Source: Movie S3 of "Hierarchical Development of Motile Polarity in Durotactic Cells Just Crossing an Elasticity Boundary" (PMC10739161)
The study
The authors culture mouse NIH/3T3 fibroblasts on photocured styrenated gelatin gels, either of uniform stiffness or patterned with a stiff square on a softer base, and study how substrate stiffness affects cell shape, movement and focal adhesions.

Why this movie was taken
It appears to belong to the set of four movies (M1 to M4) of cells on uniform gels of different stiffness, the controls for cells at a soft/stiff boundary. The caption gives only the movie number, so this assignment is by numbering; the exact stiffness is not stated (uniform gels in the study ranged from about 25 to 300 kPa). The cells stably express paxillin fused to the yellow fluorescent protein Venus, shown here in greyscale; paxillin is a scaffold protein of focal adhesions, so it marks these adhesions. Single panel. The printed clock runs from 0 to 44 min; 12 frames, so about 4 min apart if evenly spaced. No scale bar is visible.

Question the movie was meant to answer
How do the shape, position and paxillin-marked adhesions of a cell on a gel without a stiffness boundary behave over less than an hour?

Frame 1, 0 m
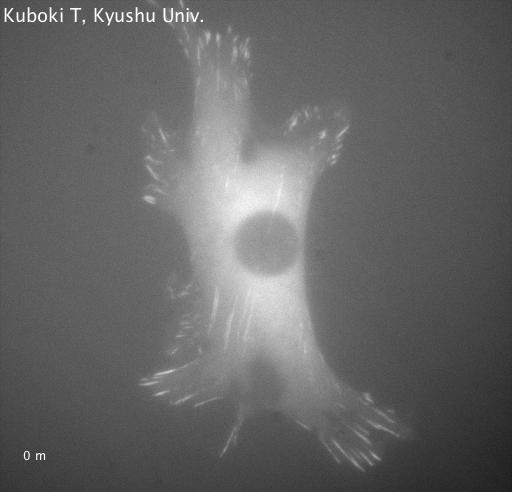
A single fibroblast is pulling on its gel from several sides at once, anchored through focal adhesions. In these plaques integrins bind the matrix, and scaffold proteins such as paxillin, with talin and vinculin, couple them to actin. In fibroblasts generally, new adhesions form under protruding lamellipodia, and those loaded by actomyosin grow and elongate along the pull while others disassemble. Because gel stiffness affects how quickly that load builds, this uniform gel tests what the cell does without a stiffness boundary to bias it.

The cell is well spread and multipolar, with no obvious single front. Paxillin-Venus is concentrated in streaks at the tips of a long, broad arm at one end, two splayed lobes at the other and shorter lobes on the flanks. The streaks fan out roughly along each lobe's direction of pull, and the cell edge curves inward between lobes, as expected of a contractile cortex slung between anchor points. Longer, thinner streaks beneath the body run along the cell's long axis, probably older adhesions aligned with stress fibres, though actin is unlabelled. The diffuse haze is mostly unbound cytoplasmic paxillin, brightest where the cell is thick and largely excluded from the round nucleus. One frame cannot show which lobes are advancing or retracting.

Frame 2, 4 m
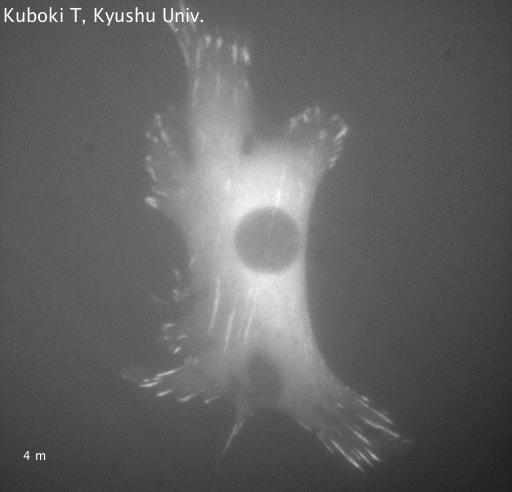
The fibroblast is remodelling its adhesions at the lobe margins while keeping most of its grip, so the edges change but the cell goes almost nowhere. In the flank lobe beside the long arm, paxillin now forms distinct streaks near the tip, where there was mainly faint signal before. In the opposite lobe an interior plaque has faded while one at the rim has brightened. This fits new adhesions assembling behind a protruding edge while some older, inner ones disassemble, though brightening could also be growth of existing plaques.

Along the lower flank, small plaques have been rearranged outward within 4 minutes, and a faint fringe now extends past the streaks of the neighbouring lobe, probably a thin new protrusion. The long streaks in the other splayed lobe and beneath the body largely persist, as expected of mature, loaded adhesions. With anchors holding at both ends, traction is probably near balance; the nucleus has barely shifted toward the long arm, too little to call migration.

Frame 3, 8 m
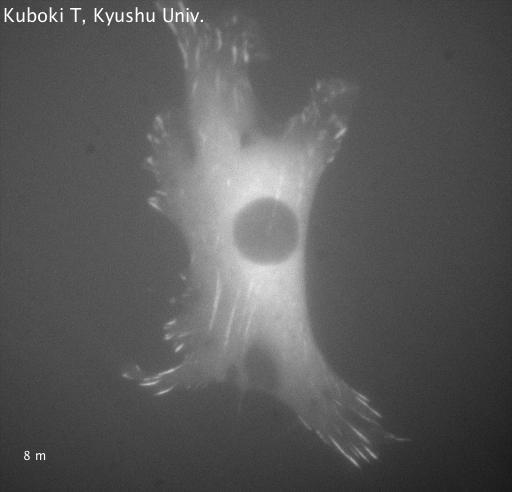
The fibroblast is beginning to show a bias along its long axis, protruding at the long-arm end while giving up weak anchorage at the opposite end. The flank lobe nearest the nucleus at the arm end has pushed a thin sheet beyond its old rim. Small, faint paxillin spots lie in the new sheet, while much of the former arc of plaques has dimmed. This fits nascent adhesions forming under a lamellipodium as those behind it turn over. The long arm also has a faint new fringe at its tip.

Between the two splayed lobes, the thin tail has largely withdrawn and nearby inner plaques have vanished, probably because adhesions disassembled under contractile load. The lower-flank edge has sorted its young plaques: those nearer the nucleus have faded, while the row beside the splayed lobe has stayed in place and brightened, so the outward rearrangement held only there. Yet both splayed lobes still gain paxillin at their extreme tips, so neither has become a simple retracting rear.

The nucleus has moved farther toward the arm while the long streaks beneath the body stay nearly fixed, suggesting internal repositioning over persistent anchors rather than whole-cell translocation.

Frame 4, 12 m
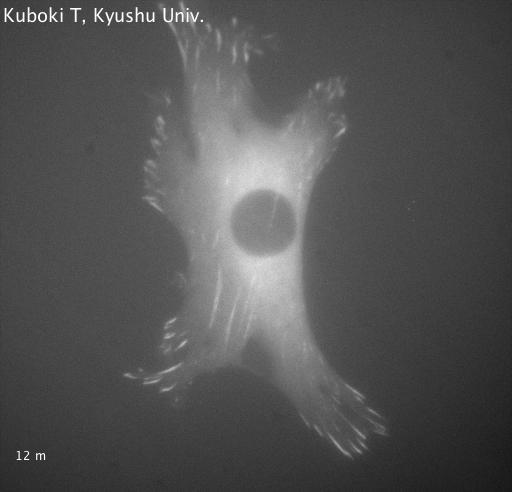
The fibroblast's bias toward the long-arm end is strengthening: it consolidates grip there and gives ground at the opposite end. The arm tip has gained paxillin spots in its new fringe, and the cell margin between the arm and the nearby flank lobe has advanced, filling the notch there. That lobe's faint outer sheet has drawn back slightly while its spots have brightened into short plaques, as expected when nascent adhesions catch the actin flow and take load. The other flank lobe has a fuller row of rim plaques and a faint new fringe alongside the arm.

At the opposite end, the edge between the splayed lobes has withdrawn further. One splayed lobe has lost its thin tip extension, and its endmost streaks sit closer to the body, probably sliding or disassembling at their outer ends, so it now looks more like a rear.

The nucleus has moved again toward the arm, and a thin paxillin streak now stands out across it, probably a ventral adhesion it has slid over. The other long streaks barely moved, which supports repositioning over fixed anchors.

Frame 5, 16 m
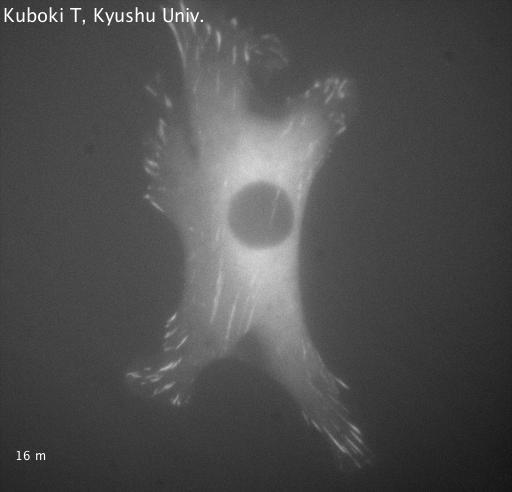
The fibroblast is now paying out at one end what it builds at the other, though still as reshaping rather than clear travel. In the splayed lobe with the long streaks, the one that lost its thin tip extension earlier, the outer margin has pulled in as several plaques there disappeared. The remaining streaks now converge in a narrower bundle, with a faint tip just beyond. Their loss probably reflects disassembly or slipping under load, with the surviving adhesions taking more of the pull.

The other splayed lobe is holding and building: its inner corner has turned a faint spot into a cluster of plaques. The edge between the two lobes keeps withdrawing, so this end of the cell is losing grip on one side only.

At the arm end, a faint curled fringe, perhaps a ruffle, extends beside the arm's plaques, the notch continues to fill, and both flank lobes add paxillin spots near their tips.

The nucleus has again shifted toward the arm, while the streak crossing it stays nearly in place, supporting a ventral adhesion beneath it.

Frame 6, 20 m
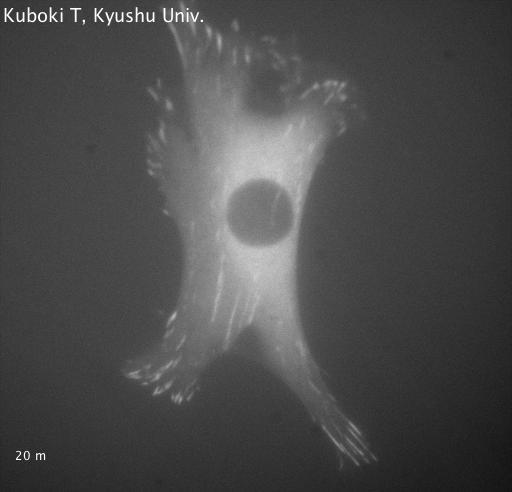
The fibroblast is turning one splayed lobe into a narrow, tensed tail while probing the gap at the arm end with new membrane. The isolated plaque on the tail's outer side has gone and that margin has drawn in, while the surviving paxillin streaks at its tip look longer and more parallel. Fewer adhesions probably now carry the pull, and they have not let go.

The flank beside the arm has lost its rearmost streak, and its edge has drawn inward to a small remnant, as expected when a corner anchor fails under cortical tension. Across the cell, faint ruffle-like material with paxillin spots now reaches around the notch between arm and lobe, and that lobe has a faint spotted fringe beyond its plaques. The other splayed lobe still adds plaques at its inner corner.

The nucleus has slowed sharply, moving armward only about a third as far as in each of the last three intervals. The streak crossing it is slightly bent and a little fainter but lies on the same line over the gel, where it already reached beyond the nuclear edge at the start. A nuclear fold would have travelled with the nucleus, so a ventral adhesion is the better reading.

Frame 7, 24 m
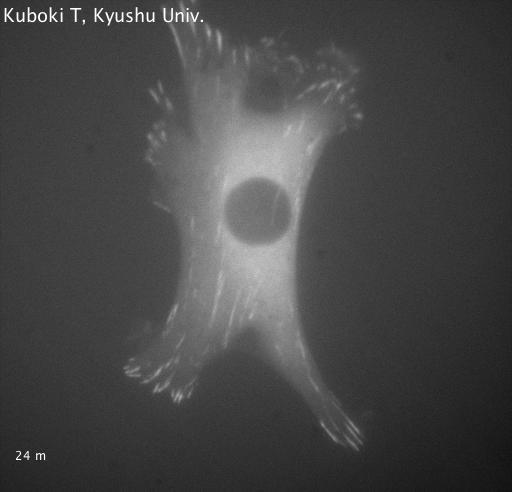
The fibroblast's tail is starting to give way while the lobe across the notch from the arm spreads, so the bias toward the arm end now involves loss of rear grip. The tail's paxillin streaks end closer to the body, and the finest ones at its tip have gone. With the remaining streaks still bright and parallel, this looks like sliding or outer-end disassembly under load rather than wholesale detachment; the hold I described at 20 m was short-lived.

The spreading lobe has pushed a spotted sheet past its former rim. New paxillin spots fringe it, one already bright, while plaques behind have lengthened into converging streaks, consistent with nascent adhesions forming ahead of maturing ones.

At the collapsed flank corner, a thin paxillin streak now reaches outward, perhaps a small re-extension. The other splayed lobe keeps its plaques and gains a faint fringe, so it is not simply retracting.

The nucleus has barely shifted. Its crossing streak stays on the same line over the gel, as a ventral adhesion would.

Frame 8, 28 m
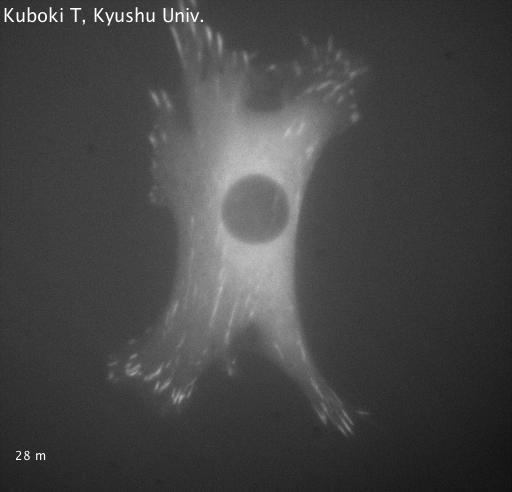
The fibroblast is losing tail grip while putting out new protrusions on several other sides, so it is redistributing its anchorage rather than committing to one front. The tail's paxillin streaks have moved toward the body as a roughly parallel set and dimmed, supporting sliding with partial disassembly. A faint streak now lies just outside the tail, where a faint fringe was before, probably a small side protrusion gaining a foothold.

The other splayed lobe has spread beyond its old rim and fringed it with fresh paxillin spots, while its older plaques persist. A small spotted protrusion has also entered the withdrawing gap between the lobes. The collapsed flank corner has filled out with a row of spots, confirming the re-extension I suspected. These gains weaken my simple arm-ward bias.

Across the notch, the lobe's fringe spots have become short radial streaks, as expected of adhesions taking load, while the ruffle-like material bridging the notch has thinned. The nucleus shifted only slightly.

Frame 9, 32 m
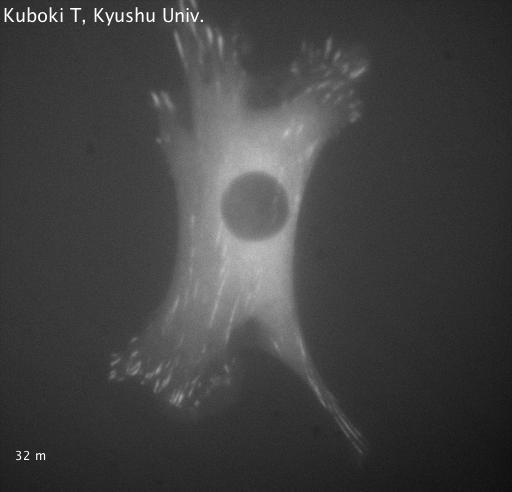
The fibroblast is swapping weak footholds for stronger ones: the flank corner fails and the arm loses grip beside the notch, while the two broad lobes consolidate. The row of paxillin spots that had refilled the corner is gone and the edge has drawn into a smooth inward curve between the remaining flank plaques and the lower body. Those young adhesions probably never matured enough to resist cortical tension.

The arm's plaques bordering the notch, present since the start, have almost vanished and its tip has narrowed, so older adhesions can fail too. The bridging ruffle has gone and the notch has reopened, yet the lobe across it now holds thicker, longer paxillin plaques. The broad splayed lobe has spread into the gap, joining the small spotted protrusion there behind a continuous spotted margin.

The tail has narrowed, yet its paxillin streaks now reach farther outward and its side foothold is gone. This corrects my reading of steady tail detachment: inner adhesions were lost, but the tip probably re-extended and gripped anew.

The long body streaks largely persist, while the nucleus crept slightly armward.

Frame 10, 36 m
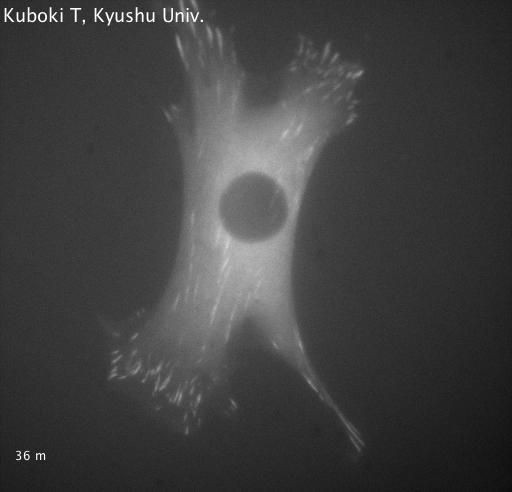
The fibroblast is giving up its weak flank foothold while the broad splayed lobe, at the end opposite the arm, keeps protruding. The flank plaques beside the arm that outlasted the corner failure have dimmed, leaving a small spotted remnant closer to the body, and the cell edge below has drawn in. These adhesions probably slid or disassembled under cortical tension.

The broad lobe now has paxillin spots well beyond its former rim, two of them in separate faint projections, and many plaques behind have lengthened into radial streaks. This fits nascent adhesions forming ahead of others taking load. Across the notch, the other lobe's streaks are crisper but its margin has drawn in slightly, suggesting consolidation rather than advance.

The tail has thinned further, yet its tip streaks hold. The nucleus has stopped creeping armward, so the early directional bias is not sustained. Its crossing streak has nearly disappeared without having moved with the nucleus, so turnover of a ventral adhesion is likelier than a smoothed nuclear fold. The long body streaks have also begun to shorten, so turnover now reaches the older central adhesions.

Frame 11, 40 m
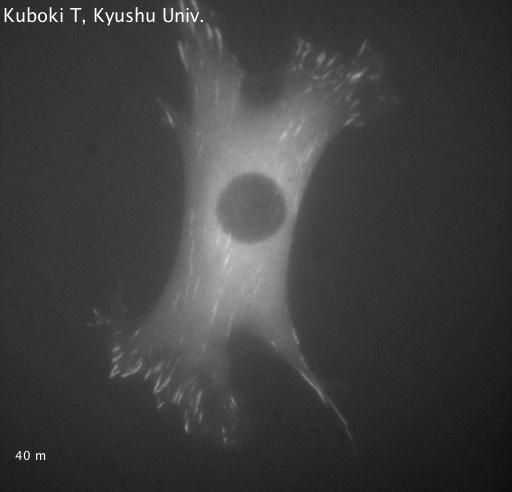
The fibroblast is losing its tail anchor while both broad lobes keep claiming new gel, so its grip is passing to those diagonally opposed lobes. The forked, bright paxillin streaks at the tail tip have faded and end closer to the body, leaving one thin thread with only a dim trace beyond. Streaks nearer the tail's base stay bright, so load has probably shifted inward as the outermost adhesions slide or disassemble. This ends the hold I described at 36 m, though the tail is not yet free.

The flank above the tail has drawn in. The nucleus keeps its level along the long axis and shifts only slightly sideways, away from that retracting flank. The long streaks beneath the body have shortened again, covering about half the area they did at 32 m, so the old central adhesions are disassembling while the rim is rebuilt.

The broad splayed lobe has new spots beyond its rim and along a side projection. Across the notch, the other lobe is probing outward again with a faint spotted fringe, so its consolidation was only a pause. Even the flank remnant beside the arm has sharpened into a small outward spike. The cell remains multipolar.

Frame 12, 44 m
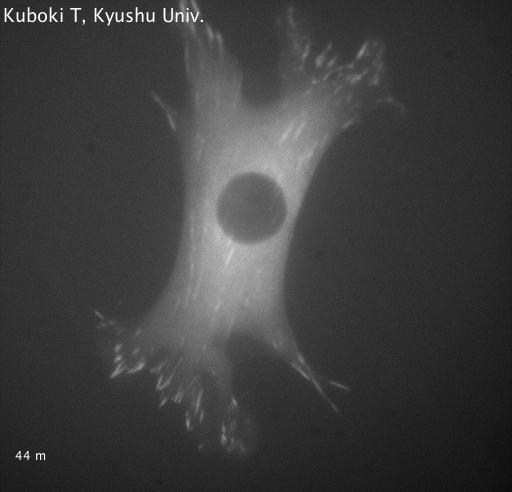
The fibroblast keeps transferring grip to the two diagonally opposed broad lobes, which are both advancing, while the tail and now the arm lose it. The tail's end has shortened toward the body, but a thin paxillin-bearing thread remains and the streaks at its base stay bright, so it is paying out its anchor rather than snapping free. Beside the tail, a short streak has brightened on a faint side branch where there was only a dim trace, probably a new foothold on a small protrusion.

The arm's streak along its flank-side margin has dimmed and drawn toward the body. Across the notch, the lobe has extended a spotted projection parallel to the arm, and its outer plaques look thicker, while the rearmost ones on its flank have faded. The broad splayed lobe has built plaques at its inner corner, with a faint sheet beyond. The flank spike has lengthened.

The nucleus has hardly moved. Over 44 minutes this cell turned over much of its peripheral adhesion and most of its early central streaks, with little net travel and no sustained front.

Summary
The fibroblast holds itself spread by balancing contractile pull across several paxillin-marked anchorages. It changes shape as protrusion builds adhesions at some sites and loss of adhesion lets the edge draw in at others.

At 0 m it is multipolar, with a long arm, two flank lobes and two splayed lobes. By 12 m it gains adhesions near the arm and the edge between the splayed lobes withdraws. The nucleus moves armward by a little over half its diameter, about three quarters of it by 16 m, then creeps and stops after 32 m.

From 16 m one splayed lobe narrows into a tail. The tail thins but reaches outward again at 32 m, and by 44 m it is a shortened thread with a small side branch. The flank lobe beside the arm shrinks to a spike, and from 32 m the arm loses its notch-side plaques and narrows. Meanwhile the other splayed lobe and the lobe across the notch widen, adding spots that become radial streaks. The long body streaks last through 32 m but have mostly faded by 44 m. Force and actin were not imaged, so load is inferred.

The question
Partly answered. On this gel, the cell reshapes strongly and turns over much of its peripheral adhesion, yet moves little. Its visible spread area stays within about 5% from 0 to 44 m, so losses and gains nearly balance, and the centre of that footprint shifts armward by only about half a nuclear diameter, as the nucleus does. The frames at 24, 32 and 44 m show the tail narrowing and the two broad lobes expanding, with adhesions concentrated at their rims. No single front persists.

The movie cannot show whether this depends on stiffness or on lacking a boundary: it is one cell, its gel's stiffness is unstated, and it contains no boundary cell to compare. It is also short, and the arm's tip leaves the field.

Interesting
1. The cell exchanges anchorage between sites: the flank lobe and tail, and later the arm, shrink while the other two lobes grow (0 versus 44 m) and spread area hardly changes. Anchors may compete through shared tension or limited protrusive machinery; in neutrophils, protrusion raises membrane tension that limits actin assembly elsewhere (PMC4900667). The pattern is clear here, but the cause is a guess. Traction microscopy with local Rac activation in one lobe could test it.

2. Paired paxillin streaks behind the lobe across the notch stay nearly in place from 24 to 44 m and lengthen in the last 8 min, though the rim lies well ahead. Central adhesions may sometimes persist while peripheral ones turn over, yet the long body streaks fade over the same minutes, so being central is not enough. I am moderately sure of the growth and unsure of their type. Active α5β1-integrin, a more specific fibrillar-adhesion marker than tensin-1 in fibroblasts (PMC7328166), with vinculin and TIRF, could distinguish fibrillar from focal adhesions.

3. The nucleus slides over a paxillin streak. The streak already runs beyond the nuclear edge at 0 m, stays on the same line over the gel while the nucleus moves across it until 32 m, then fades. A nuclear fold would have moved with the nucleus, so I am fairly confident it is a ventral adhesion. In other migrating cells, thin adhesion-linked stress fibres form mostly beneath the nucleus (PMC7877910); whether this streak belongs to one is unknown. TIRF with actin and a lamin marker would decide, and LINC-complex disruption could test whether actin coupling moves the nucleus over it.

